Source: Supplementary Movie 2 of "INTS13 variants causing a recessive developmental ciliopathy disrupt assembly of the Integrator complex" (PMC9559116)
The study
INTS13 is a subunit of the Integrator complex, which associates with RNA polymerase II. The authors study INTS13 variants found in two families with a developmental disorder, and test what the gene does in human cells, flies and Xenopus laevis embryos.

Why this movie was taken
It is part of the Xenopus loss-of-function work. Embryos were injected at the two- to four-cell stage with a morpholino that blocks translation of ints13. The movie records the mucociliary epithelium of the tadpole skin, whose multiciliated cells each normally carry many motile cilia that drive fluid over the body. Supplementary Movie 1 is listed as the uninjected control. The view is a single greyscale panel, 200 by 200 pixels, with no fluorescent marker mentioned and no label, clock or scale bar in the frames seen. Frame interval, magnification and tadpole stage are not stated. The main text describes the pair of movies slightly differently from the supplement, so the morphant condition rests on the supplement's file list.

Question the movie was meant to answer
How do the cilia on the skin move, if at all, in a tadpole injected with the ints13 morpholino?

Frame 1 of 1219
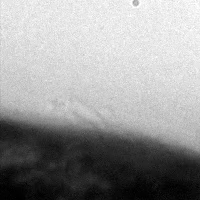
The tadpole's skin is seen edge-on, its yolky, pigmented tissue blocking the transmitted light and the clear medium lying outside. In Xenopus, multiciliated cells are scattered among mucus-secreting and other epidermal cells, and each builds many basal bodies that dock at its apical surface and grow motile cilia. Dynein arms slide the microtubule doublets of each axoneme to bend it, and when neighbouring cilia share an orientation and beat in metachronal waves, they sweep fluid over the body.

The morpholino should lower Ints13 protein by blocking its translation. Because Integrator processes RNAs and regulates transcription by RNA polymerase II, its loss could plausibly affect cilia at several steps, from the multiciliated cell's gene programme to basal body docking, axoneme assembly or motility itself.

Here at least one multiciliated cell has probably made cilia, since a patch of faint, slanted, hair-like streaks projects from the epithelium while the skin on either side looks bare. That argues against complete loss of cilia in this patch, but the streaks are too faint to judge number or length. One frame cannot tell a paused tuft from a beating one; the test is whether the streaks change angle and whether the small particle drifting or resting in the medium is carried along.

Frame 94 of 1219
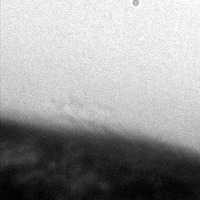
Only some of the cilia on this multiciliated cell, or small cluster of cells, are moving freely. On the side toward which the tuft leans, cilia change angle and curvature every few frames, rising as slanted streaks and dropping into low, flat bends near frames 10, 25, 58 and 82. Behind them one slanted bundle, with a dark end farthest from the skin, keeps almost the same position throughout. The moving tuft stays rooted and repeats similar bends, as expected of dynein-driven motion. Passive swaying in flow made by cilia out of view is less likely but not excluded.

Some axonemes here therefore have working motors despite the morpholino, while their neighbours are held or only tremble. Uneven dynein activity, stiff or tangled cilia, or a strand of mucus could hold the bundle. The low bends return after uneven gaps of about 15 to 33 frames, so no steady rhythm is evident.

Farther along the skin, on the side away from the lean, a faint streak close to the surface appears at 52 to 55 and again at 76. It may be a second, weakly moving ciliated group. The particle I proposed as a flow marker never moves, so it is probably stuck to glass or optics and says nothing about fluid flow.

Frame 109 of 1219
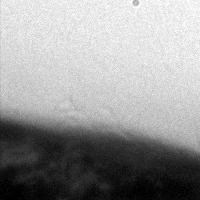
The multiciliated cell keeps bending its mobile cilia, and this closer sampling shows their shape changing within about three frames. A long streak lies low over the skin at frames 103 and 106, and by 109 it has given way to short curved ends. The small, more upright dark mark beside them is not a new bend: it is the outer end of the held bundle, in the same place since the start. The skin edge below stays put, so the epithelium is not moving the cilia. Such quick changes next to a bundle that does not follow them make dynein-driven bending more likely than passive sway, because flow should tilt both.

Wherever a slant can be read, the cilia lean the same way, and no clear sweep to the opposite side appears. The held bundle contributes part of that lean simply by not moving. In a healthy multiciliated cell, an effective stroke and a recovery stroke usually alternate. The mobile cilia could have a short or poorly coordinated beat in this morphant, but a beat plane tilted toward the viewer would look similar. Comparison with the control is needed before blaming Ints13 loss.

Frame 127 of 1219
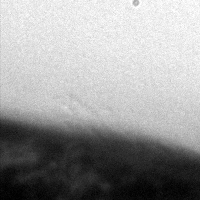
The multiciliated cell briefly gathers its cilia into a shared bend, then they lose that shape. At first the tuft is a short, broken texture with no readable common angle. Slanted streaks then reappear, and at frame 124 they form a long arch that rises from the skin and curves over at its outer end. Three frames later only fainter, straighter slants remain.

An arch like this probably means that several neighbouring axonemes bend in the same direction at nearly the same time, with dynein sliding doublets unevenly around and along each shaft. This weakens my suggestion that the beat is simply short or poorly coordinated, since at least momentary alignment is possible in this morphant. Flow could also curve flexible cilia, though such a quick, brief change fits active bending better.

The arch still leans the usual way, and no opposite sweep is visible. The jumbled phases could be cilia out of step, bending out of focus, or moving too fast to resolve.

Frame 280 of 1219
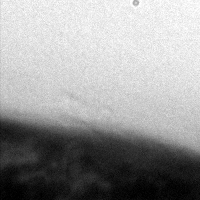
The mobile cilia of this multiciliated cell, or small cluster, keep cycling over this longer stretch, but without a steady rhythm. They drop into low, flat bends near frames 142, 169, 187, 202, 214, 235, 253 and 271, at gaps of about 12 to 27 frames, and between these they extend as long slanted streaks, clearest at 157 and 184. Returning to similar shapes from one rooted patch supports repeated dynein-driven bending, which needs a continuing ATP supply, over a single twitch or drifting mucus. At 280 they form a strong, low slanted bundle on the leaning side.

The held bundle behind them barely changes position. Mobile and nearly immobile cilia therefore sit side by side, so whatever limits motion here probably acts on individual cilia or on one of two neighbouring cells. Its fixed slant also explains some of the persistent lean; a full opposite sweep by the mobile cilia remains undemonstrated.

The skin on the leaning side shows no cilia. On the other side the faint streak near the surface returns briefly at 130, in keeping with a second, mostly still ciliated group. Multiciliated cells are normally spaced apart, so the bare stretch alone cannot show that Ints13 knockdown removed cilia.

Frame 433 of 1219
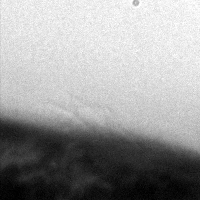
The multiciliated cell, or small cluster, now sends its longest mobile cilia farther toward the leaning side than before. From frame 283 to 298 a long bundle straightens, its dark tip moving outward beyond the zone the tuft usually occupied. Similar tips reach out again near 316, 337, 352, 367, 391 and 409, whereas earlier they got there only briefly, as at 184. The stroke may have widened, or a held or tangled group may have come free; a small tilt or focus change could also bring the tips into view.

At several of these moments the tip joins a long streak running back toward the skin, so it belongs to the tuft rather than to drifting mucus. The recurrences, about 15 to 24 frames apart, fit repeated dynein-driven bending with uneven timing.

At 433 some cilia lie flatter while neighbours slant more steeply. Part of that spread is the held bundle, which keeps its place while the others move past it. Uniform flow past passive cilia would tilt them together, so the mismatch favours active bending by some cilia and little or none by others. It need not be a metachronal phase lag. Motility shows no clear decline over this stretch.

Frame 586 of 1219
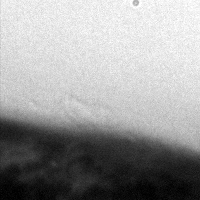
The multiciliated cell, or small cluster, repeatedly extends its longest cilia past a bundle that stays almost still. The outer tips appear near frames 442, 460, 484, 508, 523, 538, 562 and 583, mostly 15 to 24 frames apart, so the mobile cilia have a rough, uneven beat. Between extensions they lie in low, short or broken shapes, as at 451 and 496.

This explains the separate humps. At 484 the hump on the leaning side is a curved moving tip, and the other is the end of the held bundle, with a notch between them. They are therefore poor evidence for two crests of a metachronal wave. The patch standing apart from the tuft at 586 is again the outer tip: at 487 to 490 and at 523 such a tip continues into a long streak back to the skin. The tuft is better read as mobile cilia beside held ones, in one cell or two.

Part of the long, nearly parallel group at 586 is the held bundle, uncovered when the mobile cilia move aside. Dynein-driven motion clearly persists in this morphant patch, but it is confined to some of its cilia.

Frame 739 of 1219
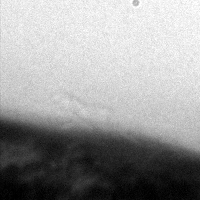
The multiciliated cell, or small cluster, keeps its mobile cilia beating beside the held bundle, and their timing is at its most regular so far. Outer tips reach out near frames 607, 625, 646, 664, 682, 697, 715 and 733, about 15 to 21 frames apart. They remain single extensions rather than a train of crests passing along the skin.

The long, fairly straight slant at 637 and 688 is mainly the held bundle, seen clearly when the mobile cilia are low or out of view. It is not a position to which the whole tuft keeps returning. The patch on the leaning side, present at 611, 663 and 713 but absent at 637 and 688, is the outer tip caught at different points in its cycle. At 643 and 730 a long streak links the outer zone to the base, so a separate neighbouring group is less likely.

From 685 to 694 the faint streak close to the skin, away from the lean, moves briefly and then stills, as expected of weak or intermittent bending in a second group. In this morphant, then, one set of cilia beats roughly, one is held, and another probably moves only occasionally.

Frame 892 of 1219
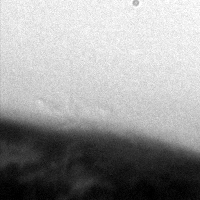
The mobile cilia of this cell, or small cluster, continue to cycle between extended and low positions, while the held bundle stays in place. Outer tips appear near frames 751, 775, 793, 817, 832, 853, 871 and 892, about 15 to 24 frames apart. Low, flat marks near the skin recur at 781, 841, 856 and 877, and at 802 many cilia gather into one strong, low bundle. Because the low mark keeps returning, it is probably cilia bent close to the surface rather than passing mucus.

The nearly upright mark at 790 is the end of the held bundle, so it does not show the mobile cilia passing through vertical. The peak at 867 is that same end with a moving group beside it, which accounts for the slope against the usual lean without any reverse sweep. At 892 the tuft is faint near its middle, but an outer tip is present, so the cilia have not stopped.

In healthy multiciliated cells, cilia extend during the effective stroke and bend near the surface during recovery. The mobile cilia here could be doing a rough version of that, but which phase is which cannot be read. On the other side of the tuft the faint surface streak moves again at 790 to 796.

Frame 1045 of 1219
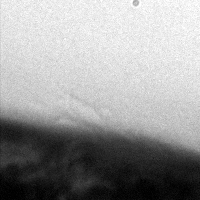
The multiciliated cell, or small cluster, keeps its mobile cilia beating, with gaps between extensions that are again uneven. From 910 to 916 they form a strong bundle traceable down to the skin, and outer tips return near 895, 919, 934, 961, 976, 997, 1015, 1030 and 1042, roughly 12 to 27 frames apart. Faint moments such as 943 fall between extensions and probably belong to the cycle; a thin, steep streak reaches the skin again by 969.

The long slant at 1045 is the held bundle, with the mobile cilia gathered low in front of it just after an extension. The persistent lean therefore has two sources: a bundle that hardly moves, and mobile cilia seen best while their tips travel outward on that same side. In healthy multiciliated cells the effective stroke is usually faster than recovery, so a quick phase could blur out of view. The lean of the mobile cilia remains weak evidence for a stroke defect, but the held bundle is harder to reconcile with a normal beat.

A second ciliated group is clearest now. Away from the lean, a thin streak close to the skin bends at 925 to 931, arching by 931, and again at 1006 to 1009, with little movement between. This looks like occasional weak bending, though a loose mucus strand is possible.

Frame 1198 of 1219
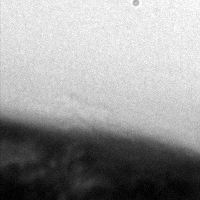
The mobile cilia still beat close to the end of the movie, so this morphant patch shows no overall arrest, though some of its cilia have hardly moved. Outer tips reach out near frames 1063, 1075, 1096, 1129, 1144, 1162 and 1186. Some linger, from about 1099 to 1111 and from 1162 to 1174, so extensions differ in length as well as spacing.

The held bundle shifts once. Its shaft moves aside at about 1117 to 1126, then settles slightly differently and stays there until about 1190. The mobile cilia may have pushed or dragged it, or it may have given a single active bend; either way it is flexible rather than rigid debris. The two humps at 1147 are its end and a moving group beside it. At 1198 the mobile cilia are faint and low, as after earlier extensions, so this need not mean that dynein is failing.

In this patch, Ints13 knockdown did not abolish ciliary movement, but working and nearly still cilia coexist. Partial loss of motor assembly, misplaced basal bodies, tangling or retained protein in some cells could produce such a mixture. No particle crosses the medium, so flow is unmeasured, and one patch cannot represent the whole skin.

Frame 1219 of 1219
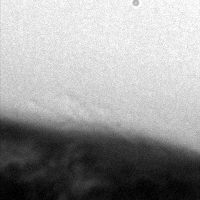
The mobile cilia of this cell, or small cluster, make one more extension before the movie ends, so the faint phase at frame 1198 again proves temporary. A slanted streak is visible at 1201, the cilia gather into a low arch at 1204, and from 1210 a tip moves outward on the leaning side. By 1219 it lies farther out, at the end of a long streak that can be followed back toward the skin.

The patch that stands clear at 1212 is therefore the tip of the tuft's own long cilia, carried outward as they straighten. Drifting mucus or a separate neighbouring group is less likely, and the movement is a bend of one bundle rather than a crest passing along the skin. The central hump barely moves because it is the end of the held bundle.

This morphant patch keeps some motility to the end, with beating cilia next to nearly still ones. Whether Ints13 loss caused that mixture needs proof of knockdown in this cell, flow tracers and more patches from morphant and uninjected tadpoles.

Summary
Multiciliated cells in *Xenopus* skin dock many basal bodies at their apical surface and grow motile cilia from them. Dynein slides the microtubule doublets to bend each cilium, and cilia with a shared orientation and slightly offset timing drive fluid along the body. Here one multiciliated cell, or a small cluster, bears a rooted tuft in which some cilia bend throughout while another slanted bundle barely moves. The mobile cilia change shape within about three frames, arching at 124 and dropping repeatedly into low bends. From about frame 289 their tips reach farther toward the leaning side, then return there about every 18 frames, usually after 15 to 24. The held bundle shifts once, at about 1117 to 1126. Farther along the skin, away from the lean, a thin surface streak moves only now and then (685 to 694, 925 to 931, 1006 to 1009). The mobile cilia are still extending at 1219. Frame interval is unknown, so these times are frame numbers only.

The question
The cilia of this morphant patch move, but unevenly: some beat to the end at variable intervals, some are held, and a second group probably only twitches. In the uninjected control movie the cilia sweep with one sharp, steady rhythm that lasts the whole recording (about 11 frames per cycle, or 9, because the sampling leaves both possible). The morphant tuft has no such sharp rhythm, only a weak tendency to repeat after about 15 to 21 frames. The two frame rates are unknown, so regularity can be compared but speed cannot. Particles cross the medium in the control; none does so here, so fluid flow in the morphant goes unreported. The comparison fits erratic and partly absent beating after Ints13 loss, but it rests on one patch per condition, and knockdown in this cell is not shown. In cultured human cells, depletion of Integrator subunits causes loss of primary cilia (PMC3863424), which supports a link to cilia but does not explain a motility defect.

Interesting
First, moving and nearly still cilia sit side by side. Confidence is high that one bundle stays put, moderate that it consists of cilia rather than mucus. Uneven motor assembly, misplaced basal bodies or tangling could explain it. Labelled cilia, dynein-arm staining and labelled basal bodies and rootlets would separate these.

Second, the outer tips reach farther after about frame 289. Confidence is high that the visible reach changes, low on its cause: a freed bundle, a wider stroke, or a small tilt or focus change. Repeated recordings at several focal planes would tell.

Third, what look like paired humps are usually a moving tip beside the held bundle, and the patch on the leaning side is the tip of the tuft's own long cilia, so neither is good evidence for a metachronal wave. Confidence is moderate. High-speed imaging from above, with tracer beads, in morphants, controls and rescued embryos, would show whether any wave or flow survives.

